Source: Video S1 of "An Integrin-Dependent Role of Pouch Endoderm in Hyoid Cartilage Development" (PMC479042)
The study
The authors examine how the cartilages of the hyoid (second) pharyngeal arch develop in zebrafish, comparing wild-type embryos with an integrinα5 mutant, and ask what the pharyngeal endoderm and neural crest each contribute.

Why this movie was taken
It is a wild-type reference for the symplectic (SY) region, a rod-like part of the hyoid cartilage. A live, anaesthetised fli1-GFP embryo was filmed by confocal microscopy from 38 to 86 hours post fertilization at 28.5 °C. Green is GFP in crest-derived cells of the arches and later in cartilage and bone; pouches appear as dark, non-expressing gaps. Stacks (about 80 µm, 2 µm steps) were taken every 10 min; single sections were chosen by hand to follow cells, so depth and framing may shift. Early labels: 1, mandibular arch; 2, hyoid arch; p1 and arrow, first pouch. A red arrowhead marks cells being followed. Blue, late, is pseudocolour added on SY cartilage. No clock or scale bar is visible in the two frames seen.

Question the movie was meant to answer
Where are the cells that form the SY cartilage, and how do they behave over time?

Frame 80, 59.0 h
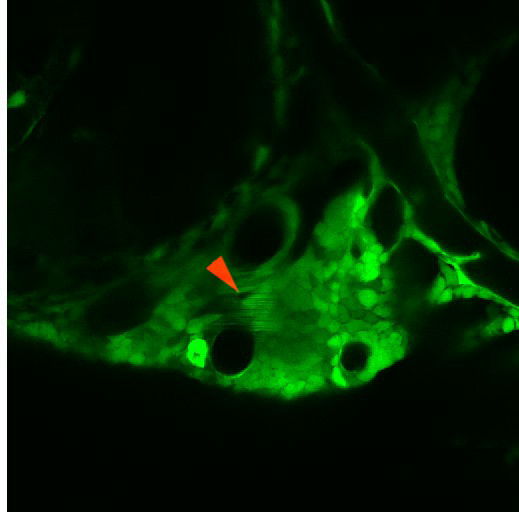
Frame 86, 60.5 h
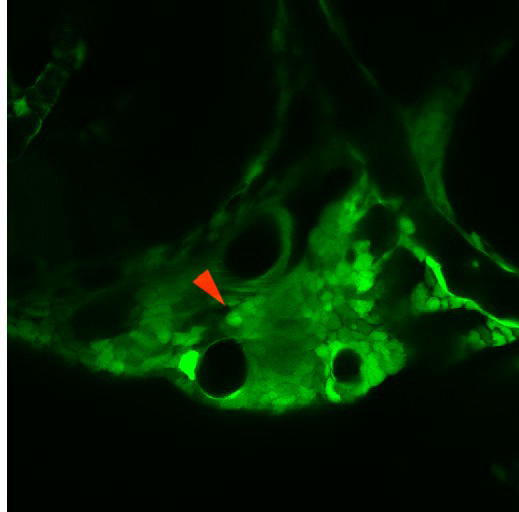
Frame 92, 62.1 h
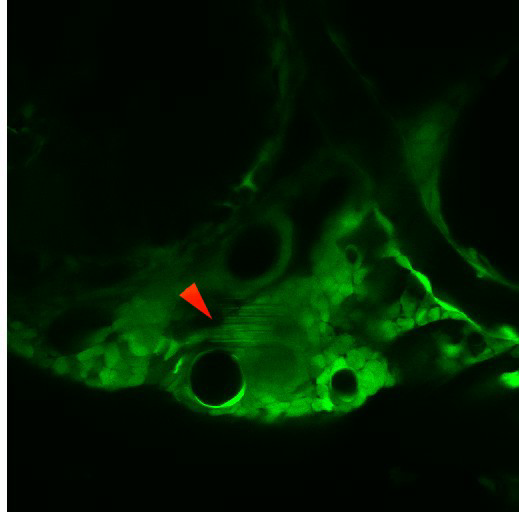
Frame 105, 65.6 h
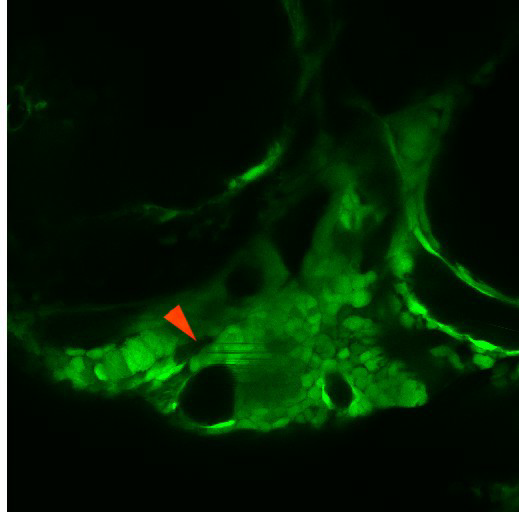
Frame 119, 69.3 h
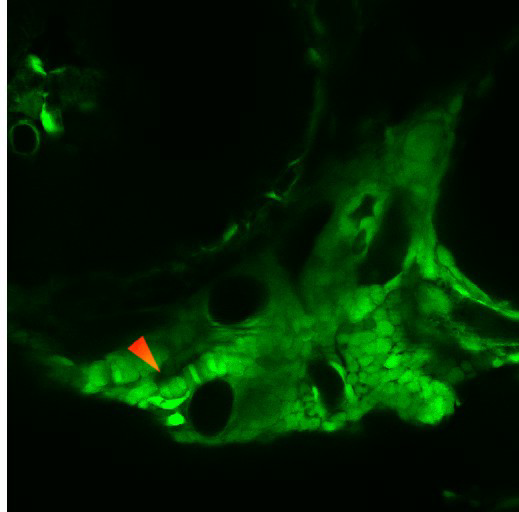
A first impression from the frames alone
SY front advances in two phases: first past the vessel, then together with it. Seen: from about 59 to 69 h the SY front goes from over the rear of the anterior ventral lumen to ahead of it, and a row of short cells with transverse borders replaces packed crest. From about 69 to 84 h the lumen makes roughly four fifths of the same displacement and the front cells keep their order. Inference: an active extension phase, perhaps intercalation, gives way to passive transport by lower-face growth. An integrin or endoderm defect could affect one phase and spare the other. The vessel itself moves and sections were hand-chosen, so the boundary between phases is approximate.

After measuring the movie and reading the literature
Cartilage rod outruns a ventral lumen, then matches it
In one filmed zebrafish embryo the tip of a hyoid cartilage rod first gains on a nearby ventral lumen and later moves forward at the same speed, because the lumen starts moving and the rod then slows by about half, while the tip still moves away from the rod's base.

What cannot be tested here: the cause. One embryo shows the rod, in one hand-chosen section per time point, and the rear of the rod is not resolved. Video S2 is the same animal and the mutant movie has no rod in view.

The symplectic is a rod of stacked cartilage cells growing forward from the hyomandibular plate (HM). The first reader saw its front pass a ventral lumen and later travel with it, and proposed active extension followed by passive transport.

The observation holds in that embryo. Between frames 80 and 119 the marked front moves 78 px and the lumen 21 px; between frames 119 and 173 the tip moves 119 px and the lumen 97 px. A kymograph shows about eight to nine cell tracks that do not cross late on. The clock needs correcting: the movie opens with 21 frozen frames, and Figure 7's stills fit times of about 55.6, 67.2 and 83.3 h for frames 80, 119 and 173. The image also drifts, and once that is removed the lumen makes about 0.62-0.69 of the tip's late advance.

Corrected for drift, two changes appear, in the same order with both ear-side landmarks. The lumen starts to move at about frame 125-128 (69-70 h). The rod front slows by about half at about frame 146-148 (75-76 h). The gap between them grows until frame 146 and then stays constant. An earlier fit without drift correction had suggested that only the lumen changed; that was too strong.

So the reader's pattern is right, with a later boundary. Is the late phase passive? The tip still moves away from HM, 307 to 360 px over frames 119-173 and 23 px over frames 150-178, while the front cells account for only 13-14 px. Tissue between HM and the front cells is therefore still lengthening, and a rod of fixed length is not simply carried. But the late tip speed equals the lumen's, and the opercular lumen gains as much on the same landmarks, which is what shared growth of the lower face would give. Whether the rear of the rod grows by itself or is stretched is open.

The paper states that cells rearrange to form the extension and shows no still between 62 and 86 h. Intercalation followed by a stable arrangement by 66 hpf is published for first-arch cartilages, and symplectic growth is cited as quantified elsewhere. What is left is a timing detail of a known process.

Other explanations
1. Reader's view, active extension then passive transport by lower-face growth (about 20%). For: gap growth stops, rod slows by half, 2 of 2 ventral lumens move forward, front cells keep order. Against: the tip still leaves HM, so a rod of fixed length is not simply carried; 'active' and 'passive' were not tested. Passive stretching of the rear of the rod is not excluded.
2. Section choice, framing or head tilt creates the phases (about 15%). For: splice at frames 104-105, moving landmarks, shrinking lumen, hand-placed arrowhead. Against: the changes at about frames 125 and 146 lie away from the splice and survive 2 of 2 landmark corrections.
3. Late advance by enlargement of the visible front cells. For: spacing grows about 20%. Against: gives only 13-14 of 53 px.
4. Early advance is wholly drift. For: in frames 92-105 the arrowhead gains only +2 to +9 px on the landmarks. Against: independently seen cell borders gain on the lumen from frame 109.

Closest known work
Nearest opened: PMC4207671 (passages): 8-h time-lapse of first-arch cartilages at 48-56 hpf, intercalation, then a stable cell arrangement by 66 hpf. Same: rearrangement followed by fixed order at nearly the same age. Different: Meckel's and palatoquadrate; no later advance and no lumen reference in the passages read. Left as new: only the timing of SY front, ventral lumen and their shared late movement in one embryo.
PMC479042 (source; passages and Figures 2, 5-8 opened): same rod and movie, rearrangement stated, no kinetics found.
PMC3698193 (passages): proposes intercalation then growth for Meckel's cartilage from fixed images; says chondrocyte number was quantified for the growing symplectic in its reference 4, which I could not open and which may already hold a growth curve.
PMC8917414 (passages): late paralysis abolishes BrdU labelling in cartilages including the symplectic; a possible source of late growth, no rod time-lapse in the passages.
PMC5536392, PMC9670821 (passages): general stacking and chondrocyte maturation.
PMC9296026 (search listing only): cell tracking of larval jaw-joint growth.

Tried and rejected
My first conclusion, that the change lies in the lumen and not in the rod, came from image-frame fits. The missing test, fits on landmark-corrected 2D distances with bootstrap, went partly against it: the rod also slows by about half, at about frame 146-148, so the claim was narrowed. Flood-fill lumen tracking leaked and lost the opercular lumen; replaced by radial edge fitting and template matching. Optical flow lost the Meckel's and ear-wall points, so there is no second lower-face cartilage reference. x-only correction made tip speed look nearly constant because head rotation trades y for x. The arrowhead's own breakpoint is unstable (93-168) and was not used for timing. Videos S2 and S3 gave no independent test.

